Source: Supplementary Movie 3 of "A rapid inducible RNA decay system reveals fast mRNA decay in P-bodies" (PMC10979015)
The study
The authors build a chemically inducible system to act on chosen mRNAs in living cells. Rapamycin joins FRB-SMG7C (part of an RNA decay factor) to FKBP-HaloTag-tdMCP, which binds MS2 sites in the target mRNA. They use it to study what happens to mRNA in the cytoplasm and in P-bodies.

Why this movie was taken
It is the low-excitation live recording, to be compared with high laser power and with arsenite-stressed cells. Mouse embryonic fibroblasts carry 24 MS2 sites in the endogenous beta-actin gene. The cells were given rapamycin, without arsenite. Left: eGFP-DDX6 (green), P-body marker. Middle: FKBP-HaloTag-tdMCP with a far-red Halo dye (magenta), reporting beta-actin mRNA; the fusion carries a nuclear localization signal, and the signal includes protein not bound to RNA. Right: merge. One frame every 5 min for 2 h; printed clock apparently h:min. The exact delay between rapamycin addition and 00:00 is not stated. Scale bar 5 µm.

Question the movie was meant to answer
How does the mRNA reporter signal behave over time, relative to the P-bodies, after rapamycin under low excitation light?

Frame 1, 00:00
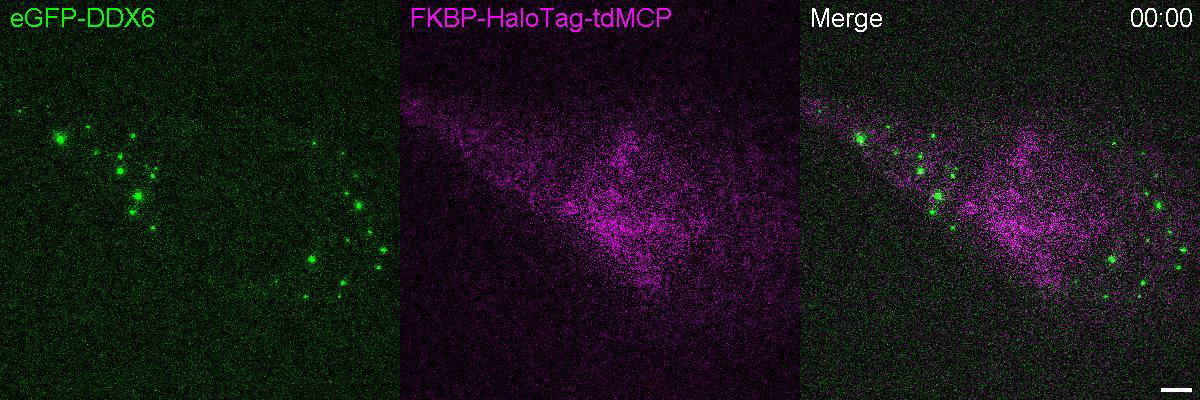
This mouse fibroblast is being set up to destroy one of its own messages on command. Beta-actin mRNA normally cycles between translation, storage and decay. From other work, DDX6 is an RNA helicase that represses translation and is needed to build P-bodies (PMC5291280), condensates that hold repressed mRNA and decay factors. Here tdMCP grips the MS2 hairpins in beta-actin mRNA, and rapamycin should bridge it to SMG7C, a fragment known to recruit the CCR4-NOT deadenylase (reviewed in PMC8233366). The test is whether the tethered mRNA gathers at P-bodies, disappears, or does both over the next two hours.

At 00:00 the cell already has about 30 detectable P-bodies, with DDX6 concentrated in compact foci of varied size. They sit in two groups, one toward the tapering extension and one on the opposite side, leaving a central area free of them. That area, where the reporter is strongest, probably includes the nucleus, where the localization signal would hold unbound tdMCP, though its irregular outline could also reflect thick perinuclear cytoplasm.

The reporter spreads as weak, grainy haze into the extension, with no clear enrichment at DDX6 foci. Rapamycin has therefore not produced obvious mRNA accumulation in P-bodies yet, although free reporter and low-light noise could hide single mRNAs or modest recruitment.

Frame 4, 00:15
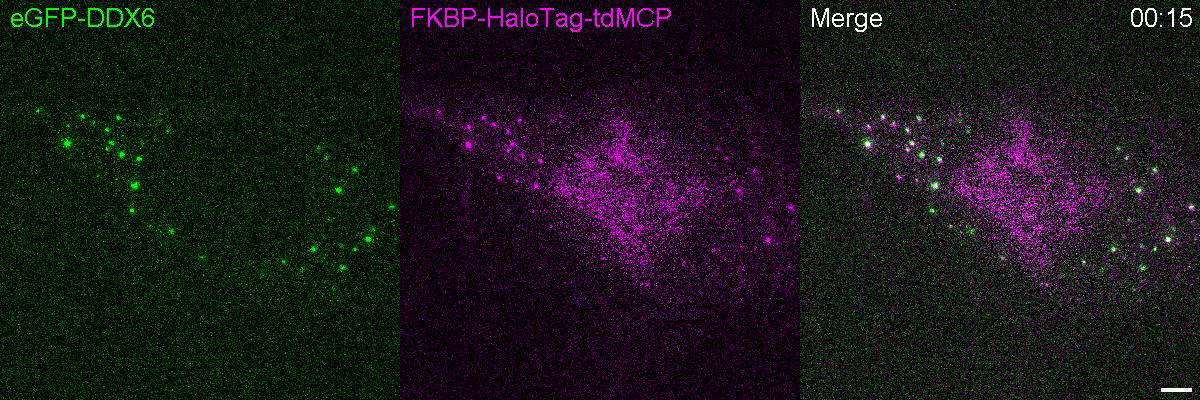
The cell is now concentrating the reporter in P-bodies that already existed. By 00:05 about half of them carry tdMCP above local background, the largest body in the extension most strongly, while the number of DDX6 foci is still unchanged. By 00:10 average enrichment has doubled, and by 00:15 nearly all bodies in the extension and about two thirds on the opposite side are loaded. Detectable DDX6 foci rise only from about 29 to 35, so recruitment rather than P-body assembly explains most of the change. Some bodies still have little reporter, and tdMCP intensity follows DDX6 only loosely, so loading is uneven.

Rapamycin has probably bridged tdMCP to SMG7C, whose CCR4-NOT partner is known to bind DDX6 directly (PMC6736043), and that link could hold beta-actin mRNA there. However, SMG7C could also carry RNA-free tdMCP into P-bodies, so the foci alone do not prove mRNA accumulation.

The haze in the extension between P-bodies thins by roughly 15%, while total tdMCP signal does not fall, so reporter is moving within the cell rather than bleaching. Whether any mRNA has been degraded cannot be read from this.

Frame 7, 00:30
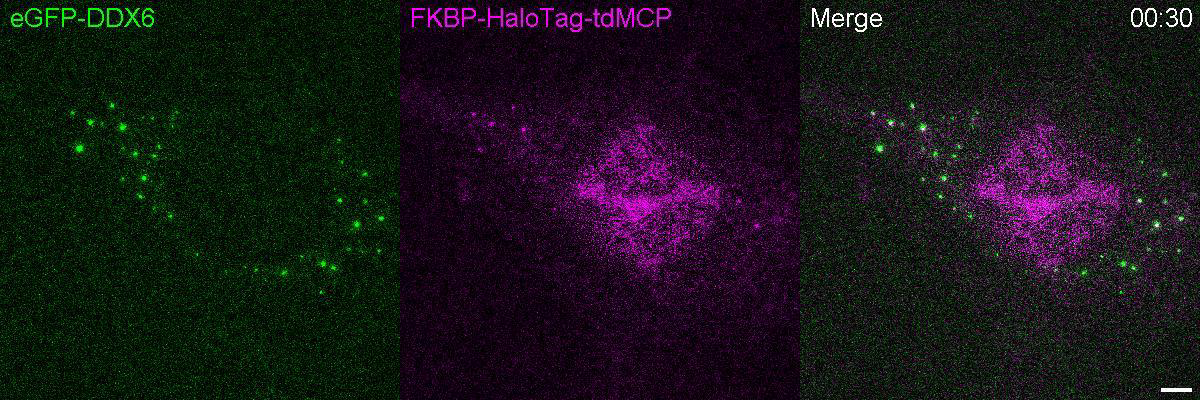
P-bodies reach their fullest load at about 00:20 and then rapidly lose tdMCP, while the condensates themselves survive. At 00:20 the bodies opposite the extension catch up, so both groups are similarly enriched. Average enrichment then drops by about a third by 00:25 and by more than half by 00:30. At 00:30 only a few foci look bright, but roughly half the bodies still hold weaker tdMCP. DDX6 foci stay at least as numerous and about as bright, so neither P-body dissolution nor loss of focus readily explains this. The largest body in the extension has lost about half of its 00:15 reporter yet remains among the better loaded; another bright DDX6 body has none.

Probably deadenylation and decay of beta-actin mRNA are freeing tdMCP, whose localization signal returns it to the nucleus. In support, the central pool gains signal while the rest of the cell loses it and total signal stays level, which argues against bleaching. Simple carriage of RNA-free tdMCP by SMG7C becomes less likely, since a lasting rapamycin bridge should keep it there, although nuclear import could also drain it. mRNA leaving P-bodies intact remains possible, and the frames cannot show where any decay occurs.

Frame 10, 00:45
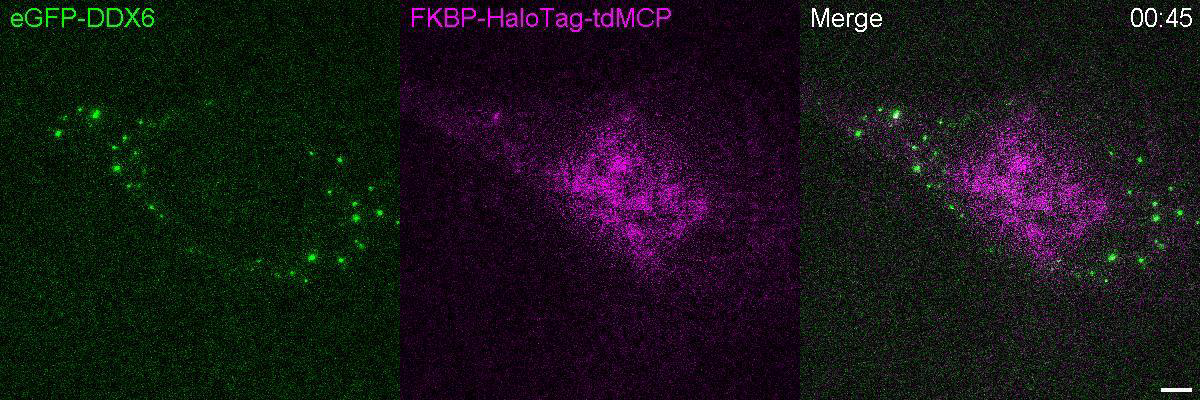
P-bodies have now given up nearly four fifths of their peak tdMCP, and the slow tail of this loss follows the faster drop before 00:30. The remaining foci on both sides weaken through 00:35 and 00:40, leaving one clear focus at 00:45, on a bright DDX6 body in the extension, and a handful of bodies barely above background. DDX6 condensates stay numerous even as they shift position, so emptying them of reporter does not dismantle them. Other mRNAs and proteins probably keep them assembled.

This loading followed by clearance is what a finite pool of beta-actin mRNA would produce if targeting outpaced new synthesis and decay then consumed it. The last loaded body may hold late-arriving or slowly processed mRNA, but intact exit is still not excluded.

Diffuse tdMCP in the extension settles at about two thirds of its starting level. The central pool has meanwhile grown from about 48% of the reporter signal at 00:00 to about 58% by 00:40, with total signal unchanged. That is redistribution toward the probable nucleus rather than bleaching, as expected if tdMCP is freed from cytoplasmic mRNA, although the pool's outline and texture fluctuate between frames.

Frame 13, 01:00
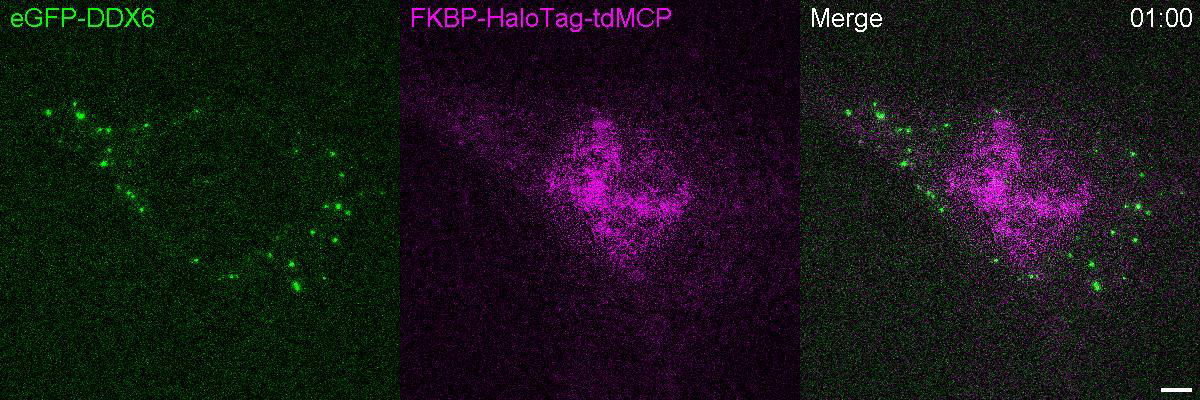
P-bodies have now lost their last clear tdMCP focus, so the loading and clearing cycle is essentially complete at this detection level. The remaining focus in the extension is weak at 00:50, still just visible at 00:55 on a bright DDX6 body, and no longer distinct at 01:00. Averaged over all bodies, a trace of enrichment remains, about a sixth of the peak. DDX6 bodies persist and shift position, so the condensates outlast this cargo.

No second wave of loading appears. If the cell keeps transcribing beta-actin, new transcripts are probably degraded too quickly, or arrive too sparsely, to build visible foci. Reduced reporter binding or intact mRNA leaving would look similar.

Diffuse tdMCP remains in the extension, probably including RNA-free reporter. The central pool stays bright and keeps the same share of the signal as at 00:40, so its net gain has stopped as the P-bodies finish clearing. Its interior sharpens into branches, which suits focal shifts or nuclear movement and does not by itself show import.

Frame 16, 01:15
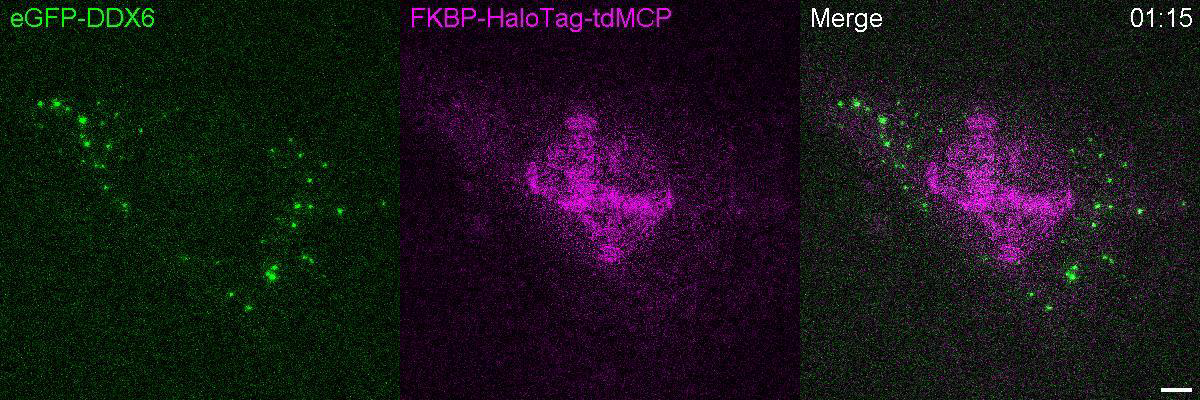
P-bodies carry no distinct tdMCP focus for another 15 minutes, so clearance now looks like a sustained state rather than a pause between rounds of loading. A few faint specks in the extension do not persist on DDX6 bodies, and only a weak average enrichment, less than a fifth of the peak, is left across all bodies. DDX6 foci remain numerous and bright on both sides, so the condensates are maintained almost without reporter cargo. If SMG7C stays bridged to tdMCP, as rapamycin should ensure, new beta-actin mRNA is probably being destroyed before it can accumulate, though fewer transcripts or less reporter binding could look the same.

The central tdMCP pool keeps its branched pattern while becoming crisper, with dense patches at its margins by 01:15. Its size and the lack of DDX6 bodies inside it favour a nucleus, perhaps folded or with regions that exclude tdMCP. The pool and P-bodies drift together by a few micrometres, consistent with cell or stage movement. The pool's share of the reporter stays level, so the redistribution seen earlier has reached a plateau; the slight dimming at 01:05 probably reflects focus.

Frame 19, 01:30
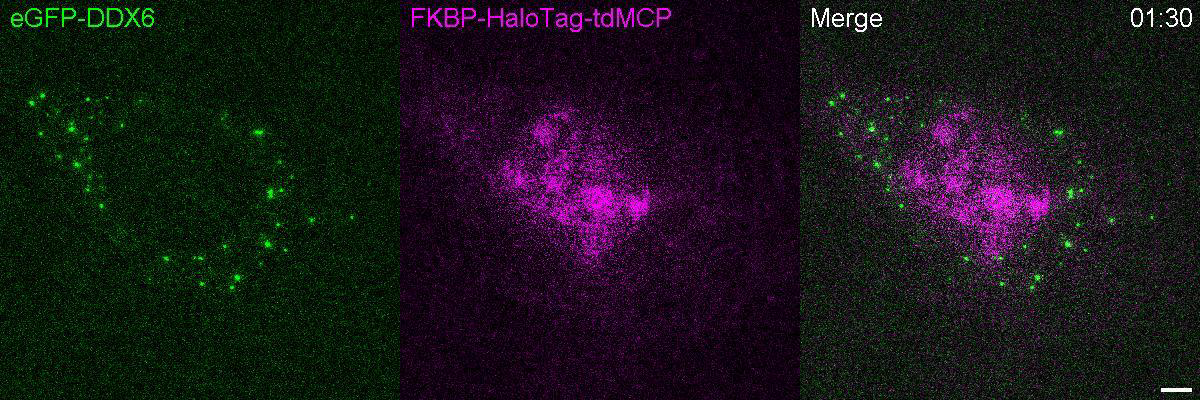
P-bodies remain without distinct tdMCP foci through 01:30, extending the cleared state to about 30 minutes. DDX6 condensates persist on both sides, so the cell still has sites that loaded readily at 00:15 but now hold no detectable reporter cargo. Continued destruction of new beta-actin mRNA remains the likely reason, although fewer transcripts or weaker reporter binding would look similar.

The cell is also shifting toward its extension. P-bodies on the opposite side move roughly 5 µm that way, while those in the extension move less, narrowing the space between the groups. Stage drift alone, which I had left open, would not do this; rear retraction or migration probably contributes.

DDX6 bodies now nearly encircle the central tdMCP pool, strengthening its identification as nucleus. Inside, branches give way to rounder patches several micrometres wide, too large for individual beta-actin transcription sites. Nuclear deformation or a changing focal plane could explain them; they do not reveal mRNA synthesis or tdMCP import.

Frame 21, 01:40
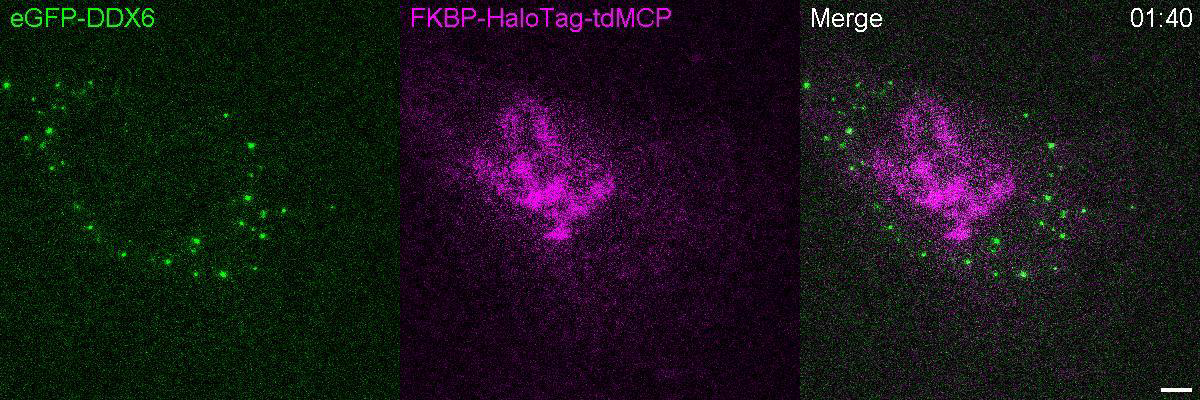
P-bodies continue to hold no distinct tdMCP focus through 01:40, while the DDX6 condensates persist. The cleared state has now lasted about 40 minutes, longer than the roughly half-hour in which most foci appeared and faded, with no sign of reloading. Continued decay of tethered beta-actin mRNA still fits best, though the frames cannot distinguish this from reduced supply or reporter binding.

The cell's contents keep moving toward the extension, but unevenly. P-bodies there and the central tdMCP pool advance about 4–6 µm, whereas several P-bodies on the opposite side advance only about 1–4 µm. This reverses the previous interval's narrowing and suggests that the front and nuclear region now lead, probably through migration, with stage drift possibly contributing.

The pool also moves away from the opposite P-bodies and becomes more deeply lobed. It keeps its area and its share of the reporter while moving and changing texture, which fits a lobed or tilted nucleus better than a loose patch of perinuclear cytoplasm.

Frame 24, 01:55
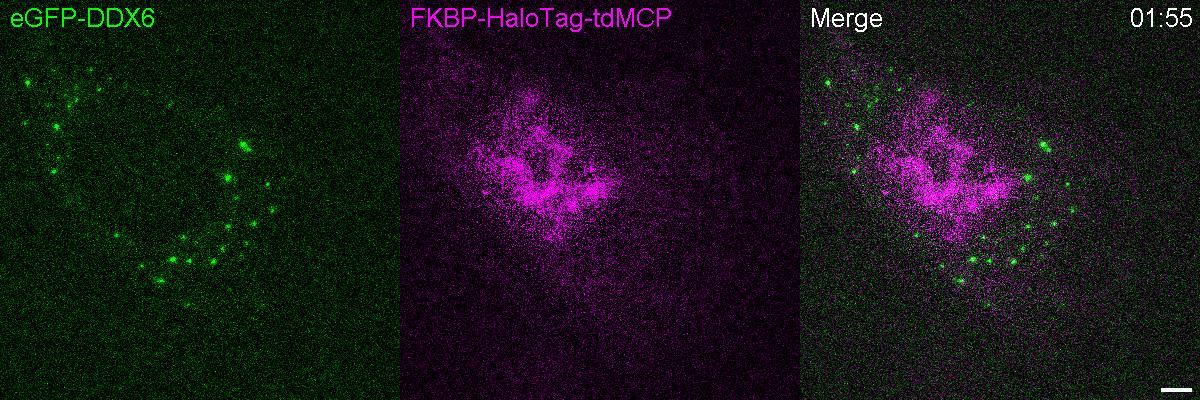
P-bodies remain almost entirely cleared to the end of this interval, now about 55 minutes, with one brief exception. At 01:50 a single body on the side opposite the extension carries a tdMCP focus centred on its DDX6, about as strong as an average body at the height of loading; no such focus is there at 01:45 or 01:55. It may be a small cluster of newly made beta-actin mRNAs arriving and being removed within minutes, as expected if targeting still operates. One frame cannot exclude a reporter aggregate or chance overlap, and it is not a second wave.

DDX6 condensates persist and remain mobile. Near the opposite margin, a bright body and smaller neighbours at 01:50 give way to a larger, elongated body at 01:55. The cluster's total DDX6 signal is unchanged, so the neighbours have probably joined it, suggesting contact or the start of coalescence, though overlap in depth could look the same.

The central tdMCP pool stops advancing while several opposite-side P-bodies draw closer to it, so the earlier forward movement was not sustained. Its lobed form, with internal regions poor in tdMCP, persists.

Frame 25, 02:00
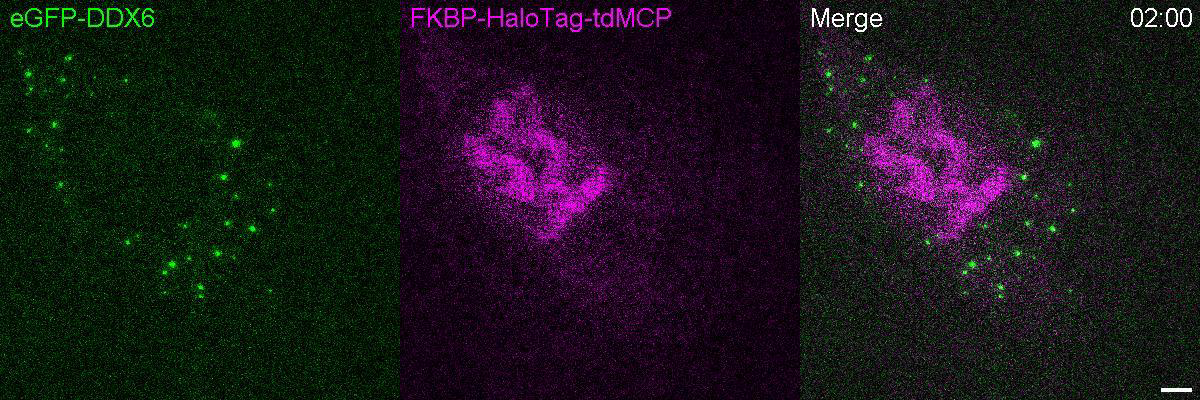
P-bodies end the two hours as they have been since about 01:00, rich in DDX6 but without distinct tdMCP foci. The single focus at 01:50 therefore did not start a new round of loading. Under low excitation the reporter begins to gather in existing P-bodies by 00:05, peaks at 00:15–00:20, is more than half gone by 00:30 and nearly four fifths gone by 00:45, and does not build up again. Only a weak average enrichment persists. Targeted decay of beta-actin mRNA remains the likeliest cause, but mRNA release or loss of reporter binding would need an independent RNA measurement to exclude. Total tdMCP signal has not fallen, which argues strongly against bleaching, and the central pool still holds the larger share it gained by about 00:40.

The elongated DDX6 body near the opposite margin is now a single, rounder focus with nearly the same total DDX6. That fits two condensates fusing and relaxing as liquid-like bodies do, though rotation or overlap in depth remains possible.

The central pool resolves into thick, sharp-edged lobes around tdMCP-poor regions, probably a folded or internally patchy nucleus coming into focus rather than sudden import.

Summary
DDX6 helps build P-bodies, condensates of repressed mRNA and decay factors. In this fibroblast, rapamycin should link tdMCP on beta-actin mRNA to SMG7C, which is known from other work to recruit CCR4-NOT deadenylase (PMC8233366). At 00:00 the cell already has about 30 P-bodies, without clear reporter enrichment. By 00:05 about half carry tdMCP, with P-body number unchanged, so existing condensates are being loaded; loading peaks at 00:15–00:20. More than half of the enrichment is gone by 00:30, one clear focus remains at 00:45, and none is distinct by 01:00. Apart from one bright but brief focus at 01:50, P-bodies stay nearly cleared to 02:00, yet DDX6 persists in them. The central tdMCP pool, probably the nucleus, grows from about 48% to 58% of the signal by 00:40 and then holds that share, while total signal does not fall. Bleaching is therefore not the cause, and recruitment followed by decay of a finite mRNA pool, with tdMCP released to the nucleus, is the likeliest explanation.

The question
Under low excitation, tdMCP accumulates in P-bodies only transiently. Average enrichment is absent at 00:00, maximal at 00:15–00:20, about 40% of peak at 00:30, a fifth at 00:45 and a sixth at 01:00, with no renewed accumulation by 02:00. P-bodies outlast their reporter cargo. The companion movies, one cell each, agree: another low-excitation cell loads and clears on the same schedule and also gains nuclear share. Under high excitation, and in low light after arsenite, many foci still persist at 2 h. A cell given arsenite without rapamycin shows no wave of loading. The movie answers clearly how the reporter behaves, but only partly what happens to the mRNA. Decay fits best, yet intact release, lost tdMCP binding or some transport of RNA-free tdMCP remain possible. Nor can it show where decay occurs.

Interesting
P-bodies load and clear unevenly. At 00:30 the largest body in the extension still keeps about half of its 00:15 tdMCP, while another bright DDX6 body has none. P-bodies may differ in mRNA supply or decay-factor content. Confidence is moderate, because focus and noise contribute. Tracking bodies in 3D with a labelled CCR4-NOT subunit and beta-actin FISH would test this.

Two DDX6 bodies may fuse near the margin opposite the extension. An elongated body at 01:55 becomes rounder by 02:00 while the cluster's total DDX6 stays nearly constant, as liquid-like condensates would. Confidence is low to moderate, since overlap or rotation could look similar. Fast 3D imaging and photobleaching recovery would help.

The central tdMCP pool becomes strongly lobed around tdMCP-poor regions, from 01:15 to 02:00. It could be a folded nucleus with regions excluding tdMCP, or nuclear shape changing as the cell moves. The reporter is also patchy inside nuclei of the high-excitation and arsenite cells, so the pattern need not be a result of mRNA clearance. Confidence is low to moderate, because no nuclear marker is present. DNA, lamin and nucleolar markers in 3D, with and without rapamycin, would distinguish these.

